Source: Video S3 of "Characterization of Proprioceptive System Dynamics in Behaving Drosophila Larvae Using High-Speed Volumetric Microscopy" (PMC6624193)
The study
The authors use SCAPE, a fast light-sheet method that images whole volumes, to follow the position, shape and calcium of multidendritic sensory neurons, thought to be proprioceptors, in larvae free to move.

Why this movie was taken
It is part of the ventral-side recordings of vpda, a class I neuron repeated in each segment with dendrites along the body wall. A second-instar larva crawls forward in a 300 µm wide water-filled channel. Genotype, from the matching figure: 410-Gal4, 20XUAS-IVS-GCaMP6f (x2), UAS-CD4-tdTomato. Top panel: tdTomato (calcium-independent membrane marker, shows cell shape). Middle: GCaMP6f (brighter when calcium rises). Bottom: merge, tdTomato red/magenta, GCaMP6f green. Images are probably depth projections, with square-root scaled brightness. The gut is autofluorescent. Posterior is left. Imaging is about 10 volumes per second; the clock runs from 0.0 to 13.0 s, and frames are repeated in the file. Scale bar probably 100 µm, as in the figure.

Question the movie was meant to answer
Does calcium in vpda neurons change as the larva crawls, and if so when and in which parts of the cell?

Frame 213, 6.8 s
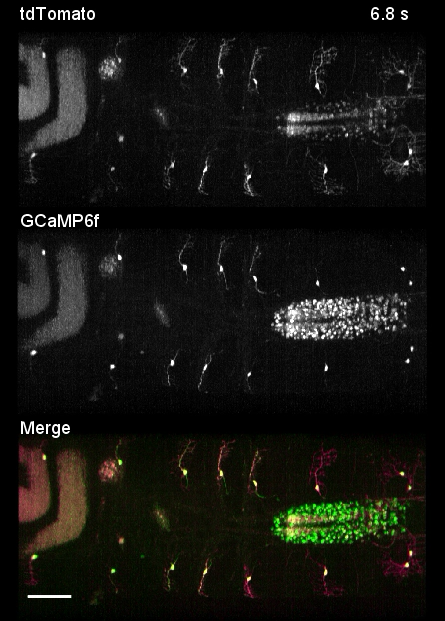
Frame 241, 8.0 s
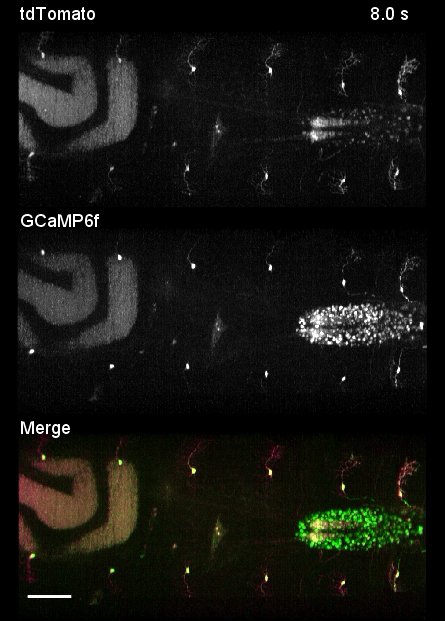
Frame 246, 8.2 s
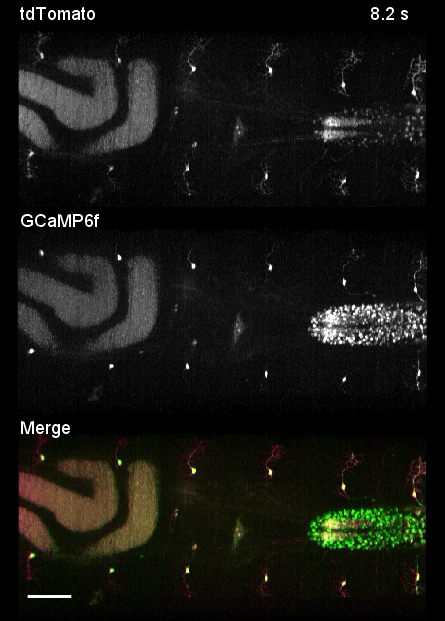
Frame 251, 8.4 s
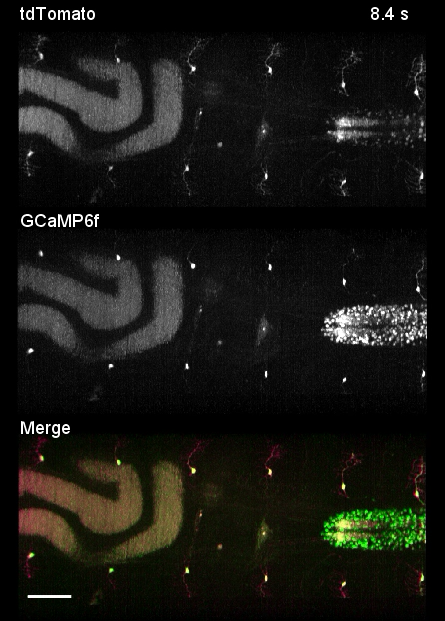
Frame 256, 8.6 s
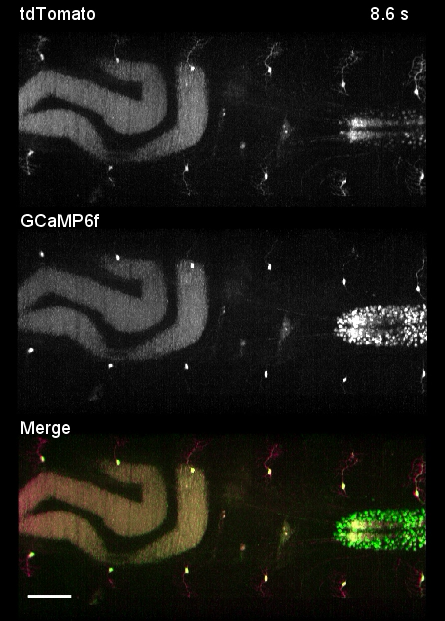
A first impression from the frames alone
GCaMP6f can fill the probable axon while the folding dendrite still looks tdTomato-dominated. The frames show a strongly GCaMP6f-weighted process toward the cord when the same cell's dendrite still looks mostly tdTomato, most clearly at 10.7 s before the dendrite brightens at 10.9 s. Dendrite-first transduction would predict the opposite visible order. As inference, spikes may reach the axon before much calcium enters the dendrite, calcium channels may be denser in the axon, or the axon may have its own input. The plain alternative is that CD4-tdTomato is sparse in the axon and dense in bundled dendrites, so equal calcium rises look unequal in the merge. Axon brightness and order are therefore two separate questions.

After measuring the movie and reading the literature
Axon looks green because red marker is missing
When a segment of a crawling fly larva contracts, calcium rises in both the axon and the dendrite of its position-sensing vpda neuron; the axon looks vividly green because it carries almost none of the red membrane marker, and whether its calcium truly rises a little earlier is not settled.

The tests that matter most for an axon-first claim came out null or could not be run. Noise-threshold onset showed no order, 5 against 5 of 13 scorable events. Unprojected linear data, spike block and voltage imaging are not available.

A larva's vpda neuron folds its dendrite when its segment contracts, and its calcium rises. The first reader saw a green axon beside a still-red dendrite and asked which rises first.

The picture is real. In soma-centred strips the axon lights up in GCaMP6f in each wave. Axon GCaMP/tdTomato exceeded the dendrite's in 14 of 14 clean events. Tracing the axon shows why: tdTomato lies near background along it in 5 of 6 cells, at rest and when active, while GCaMP rises strongly. The sixth is overlapped by a tdTomato-bright branch. The dendrite is rich in tdTomato. So the merge colour says nothing about order, as the reader's plain alternative proposed.

Order was measured apart. The 10.7 s example is weak: the dendrite was rising by 10.4-10.5 s and gut hid the axon just before. After scaling each trace to its own peak, the axon reached 20% earlier in 12 of 14 events and 50% in 11 of 14, in five cells of one larva. All 36 combinations of regions and thresholds gave axon-first medians of 0.03-0.12 s, while two dendrite regions compared with each other gave about zero. One cell, B6, showed no clear lead. Peak and decay times did not differ from the raw dendrite. The lead is comparable to one volume.

Dorsal class I cells in Video S5 have the same green axons. There the 20% rise was axon-first in 10 of 12 events but half-rise split 6 and 6.

Depth remains open. I first took resting tdTomato processes for the axon; they follow another path, so that argument is withdrawn. Axon GCaMP outlasted dendritic folding in 12 of 12 scorable events, which speaks against, but does not exclude, an axon that enters view only on folding.

The paper marks axonal and dendritic rises with arrows and plots somas only. Axon-first calcium is known in class IV nociceptors after laser stimulation. I found no report for class I in crawling in open papers.

Seen: calcium rises in the axon, and the axon lacks the red marker. Possible: a small axon lead in vpda. Untested: its cause, whether spikes, channels or input.

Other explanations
(a) Lead is a measurement effect: folding and projection of the dendrite, display processing, video compression, or GCaMP nonlinearity. For: null threshold onset, dendritic tdTomato rises several-fold on folding, S5 half-rise split. Against: same sign over ROI pairs, null dendrite-dendrite control. 45%.
(b) Axon enters imaged depth only on folding. My earlier test fails: the tdTomato processes seen at rest in A7, A8 and B5 do not follow the active axon's path and look like small ventral dendrites, and the axon has too little tdTomato to serve as its own control. Indirect evidence against: half-decay of axon GCaMP came after half-decay of dendritic tdTomato folding in 12 of 12 scorable events, by a median 1.9 volumes, two by under 0.4 volume, so the axon stays visible as the segment unfolds. Not excluded, 10-15%; it could also distort the rise time.
(c) Scan skew within a volume: it should reverse between body sides; the lead is seen on both (A5, A7 and B5, B7). 3%.
(d) Denser axonal calcium channels, or separate axonal input: untested; nothing here supports a separate input.
(e) Dendrite-first transduction with little dendritic calcium: not excluded, since calcium is not voltage.
(f) Another cell's axon: unlikely for vpda, whose process joins its soma; possible in S5, a ddaD+ddaE bundle.

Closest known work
PMC8390926 (opened, passages), Basak 2021: class IV nociceptors, GCaMP6f, laser; axonal latency shorter than dendritic, by >=500 ms in the dendrite. Same: da neuron with axon-first calcium. Differs: nociceptor and damage stimulus; there a large lead, here about 0.1 s and unsettled. What would be left as new: the order in class I proprioceptors in natural crawling.
PMC4786431 (opened, passages), Terada 2016: class IV dendritic calcium transients need TRPA and L-type channels; axon-bundle spikes lag somatic spikes. Differs: heat; no axon-dendrite calcium order in passages read.
PMC6624193 (source, opened): axon and dendrite rises, no order.
PMC6664352 (not opened; search result): review of calcium by compartment.

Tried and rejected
Withdrawn: using tdTomato at rest to exclude depth entry. A6, A8 and B8 dropped from timing for gut or nerve-cord overlap. Soma timing dropped for saturation. Ratio-corrected dendrite: axon lead 2.87 volumes at 50% (13 of 14), not relied on because folding packs tdTomato-rich fine branches. The 0.3-0.5 s lead in two S5 cells did not hold at half-rise over 12 events. No difference from raw dendrite in peak time or decay.

